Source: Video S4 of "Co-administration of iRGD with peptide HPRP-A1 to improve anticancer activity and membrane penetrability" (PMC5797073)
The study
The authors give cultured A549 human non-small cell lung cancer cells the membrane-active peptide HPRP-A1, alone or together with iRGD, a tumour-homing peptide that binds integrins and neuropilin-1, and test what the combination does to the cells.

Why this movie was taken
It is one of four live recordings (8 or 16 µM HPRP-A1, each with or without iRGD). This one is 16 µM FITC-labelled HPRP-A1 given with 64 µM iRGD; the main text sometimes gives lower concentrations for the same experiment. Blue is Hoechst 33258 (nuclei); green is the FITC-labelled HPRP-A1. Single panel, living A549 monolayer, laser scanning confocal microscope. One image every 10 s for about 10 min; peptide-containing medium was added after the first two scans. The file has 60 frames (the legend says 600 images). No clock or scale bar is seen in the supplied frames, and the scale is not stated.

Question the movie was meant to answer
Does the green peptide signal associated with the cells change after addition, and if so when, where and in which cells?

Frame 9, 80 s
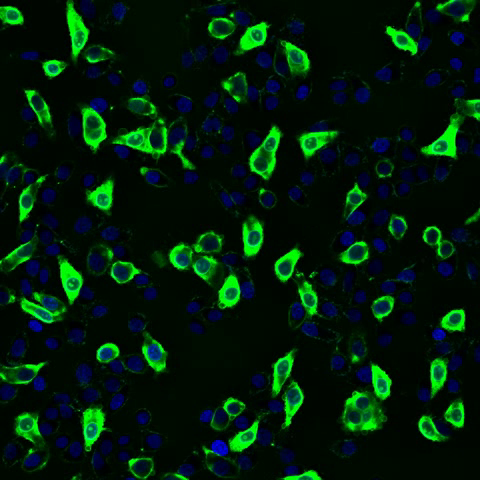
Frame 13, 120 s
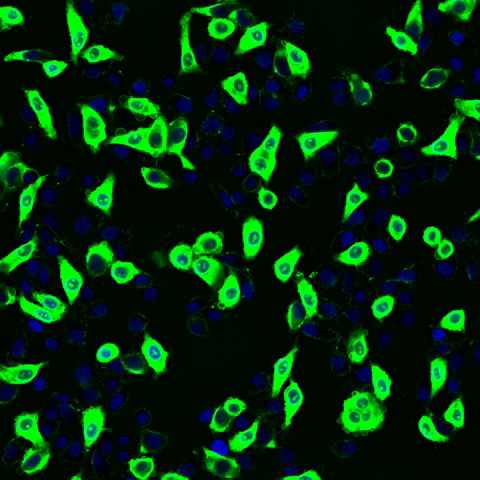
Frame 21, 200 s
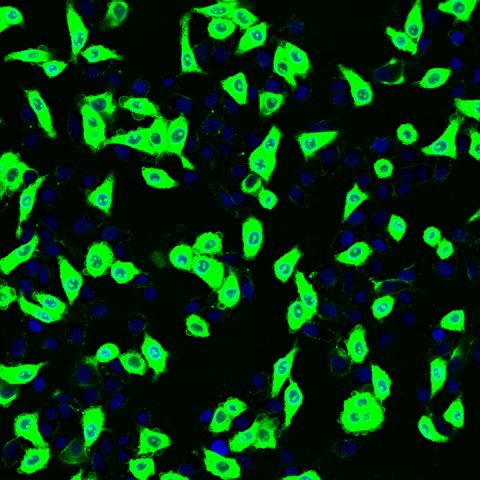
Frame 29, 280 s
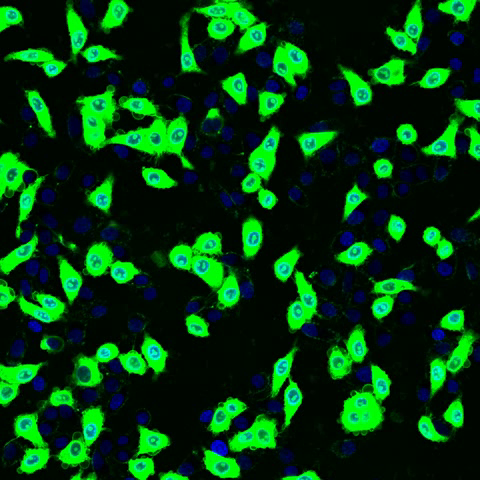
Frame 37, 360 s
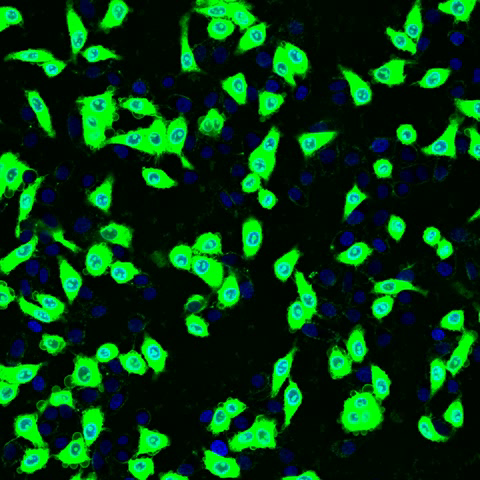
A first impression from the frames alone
Near all-or-none split, consistent with early loaders acting as sinks that spare later cells. Seen: most cells end either saturated or dark, many new cells load up to about 120-130 s, and then loading slows sharply although single cells still fail until 590 s. The notes record haze in the medium falling to about half its peak by 200 s. Inference: strong intracellular binding makes each breached cell a large sink, so the final loaded fraction could depend on peptide per cell rather than concentration alone. Established elsewhere: such sparing is described for LL37 in E. coli (cited in the notes). Inherited differences in membrane resistance remain an equal alternative.

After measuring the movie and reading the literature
Loading cells dim the peptide around them
At the higher peptide dose about half of the cancer cells fill with peptide and half stay dark; in both movies at that dose the medium dims briefly around the first cells to fill, but the movies do not show that this is what leaves the other cells dark.

Two limits come first. Whether the final loaded fraction depends on peptide per cell cannot be tested in these movies, which lack varied density, replenishment or spent-medium transfer. The neighbour test that can be run came out for sparing in S4 only, and was not repeated in S3.

The observation holds. At 16 uM with iRGD, 113 of 232 A549 cells load to display saturation; only nine end between the dark and bright states. Loading peaks at 60-120 s (56 of 221 cells at risk), falls to 6 of 143 in the fourth minute, and continues singly to the end. Haze in the medium halves by 200 s, then partly recovers. S3, the same dose without iRGD, is similar. At 8 uM few cells load, haze only rises, and loading in S2 is still accelerating.

The sink part gains direct support. The medium is dimmer around early loaders in both 16 uM movies: local haze falls by a mean 13% over 56 events in S4 and 18% over 20 events in S3. The zone follows the true positions of loaded cells and fades by frame 25 while they remain saturated. Out-of-focus glow would do the opposite. That the dimming is peptide uptake, and not quenching, is inferred. S2 has no event-aligned dip in 18 events, though its normalised ratios show that this measure can mislead; S1 was not measured.

The sparing part is not shown. In S4 the nucleus fills as fast in late loaders as in early ones, but perinuclear filling slows in both movies, and nuclear filling slows in S3. Supply may therefore be reduced but is not exhausted. At equal local haze, loading in S4 falls from 7 of 164 to 2 of 1309 cell-frames, and when haze recovers loading does not; a fixed background would weaken this. Each loaded neighbour within 45 px goes with a 29% lower hazard in S4 (96 events). In S3 contact neighbours have no effect and other distance bands swing both ways. Crowded cells load less in both movies, which geometry could explain.

The best reading is that cells differ in susceptibility or in progress to breach, and that the first to load also draw down nearby peptide for a minute or two; depletion as the main cause keeps about 30%. Fig 5 shows dark cells and the plateau without discussing either in the passages read. One-hour PI data suggest that many dark cells may load later. Sequestration by dying cells is established in bacteria and modelled with host cells; only the dim zone around single mammalian cells is left as new.

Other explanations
(a) Depletion is the main cause of sparing (about 30%). For: haze halves as loading slows, only at 16 uM; filling slows by up to about 1.6-fold; S4 neighbours within 45 px, HR 0.71, z -2.6, and Delaunay 0.71, z -2.5 (96 events). Against: S3 Delaunay 1.02, z 0.1 and 0-45 px 0.77, z -1.5 (63 events); S3 other bands +1.7, -3.0, +2.4, so spatial structure gives false positives; local haze two frames earlier gives HR/SD 1.14, z 1.3 in S4 and 0.74, z -2.6 (wrong sign) in S3. Simulated power in S3: 0.94 for a strong effect, 0.53 for a moderate one, so a moderate effect is not excluded. (b) Geometry: cells with more neighbours load less (AUC 0.38 in S4, 0.35 in S3); fits crowding without depletion. But nuclear area, Hoechst, early surface green and pre-load footprint do not predict loading (AUC 0.47-0.57). (c) Injection and mixing (900 ul onto 100 ul): may explain part of the whole-field rise and fall, not zones centred on loading cells. (d) FITC dimming from pH or leaked quencher: about 15%, untested. (e) Display, baseline or compression artefact: about 10-15%; late S4 and S3 frames argue against it, but S2 early ratios of 0.70-0.79 show that the baseline-normalised measure can mislead.

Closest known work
Nearest opened: PMC6298785 (Snoussi 2018): E. coli dying under LL37 absorb much dye-tagged peptide, supernatant falls with inoculum, others survive. Same: two states and a peptide sink. Differs: bacteria, bulk depletion measured, sparing tested. Left as new here: a transient dim zone in the medium around single loading mammalian cells in 2 movies; sparing is not left as new because it is not shown. Also opened: PMC12467774 (review; sequestration by dead cells, cites Savini 2017 on host cells, not opened); PMC10663724 (Lee 2023; theory of trapping and cell density with host cells); PMC4583266 (FITC-HPRP-A1 time series in HeLa every 30 s, entry by membrane damage; no split or medium signal in passages read). Abstract only: PMC8757749 (theory), PMC6839859 (HPRP-A1 with kla in A549), PMC3882240 (peptide uptake per cell rises at lower cell density).

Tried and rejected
Rejected as causes: drift; detector lag in S4. Results against my reading: perinuclear fill time slows with onset in S4 and S3; S2 frame 60 near/far ratio 0.947 lies below its null (minimum 0.961), and S2 early ratios 0.70-0.79 lie below theirs at frames 5-9, blamed on one bright debris spot inflating the smoothed baseline but not proved; S2 raw haze shows no dip near cells (9.5 near, 9.1 far). S4 isolated events: about 10% dip at frames 4-8 (n=15, SE 4%), none at 9-14 (n=14); S3 15% (n=11) and about 10% (n=13). The placebo dark-cell ratio rises 9% in S4 and 13-18% in S3, as expected if far rings hold loading cells. Tile density against loaded fraction: rho -0.46, p 0.07 (S4); -0.27, p 0.32 (S3). Join counts: dispersed in S4 (k=8 p 0.013), not in S3; S2 dispersed at k=1 only (p 0.03); S1 clustered at k=1. In the simpler model S4 neighbour z was -2.9 to -3.6 and S3 -1.0 to -1.8; the fuller model weakened them. No multiplicity correction. Not run: per-event dip counts, S1 halo, a debris-masked S2 repeat (calls nearly used up). No scale, so no mass balance. The paper search covered open papers only.

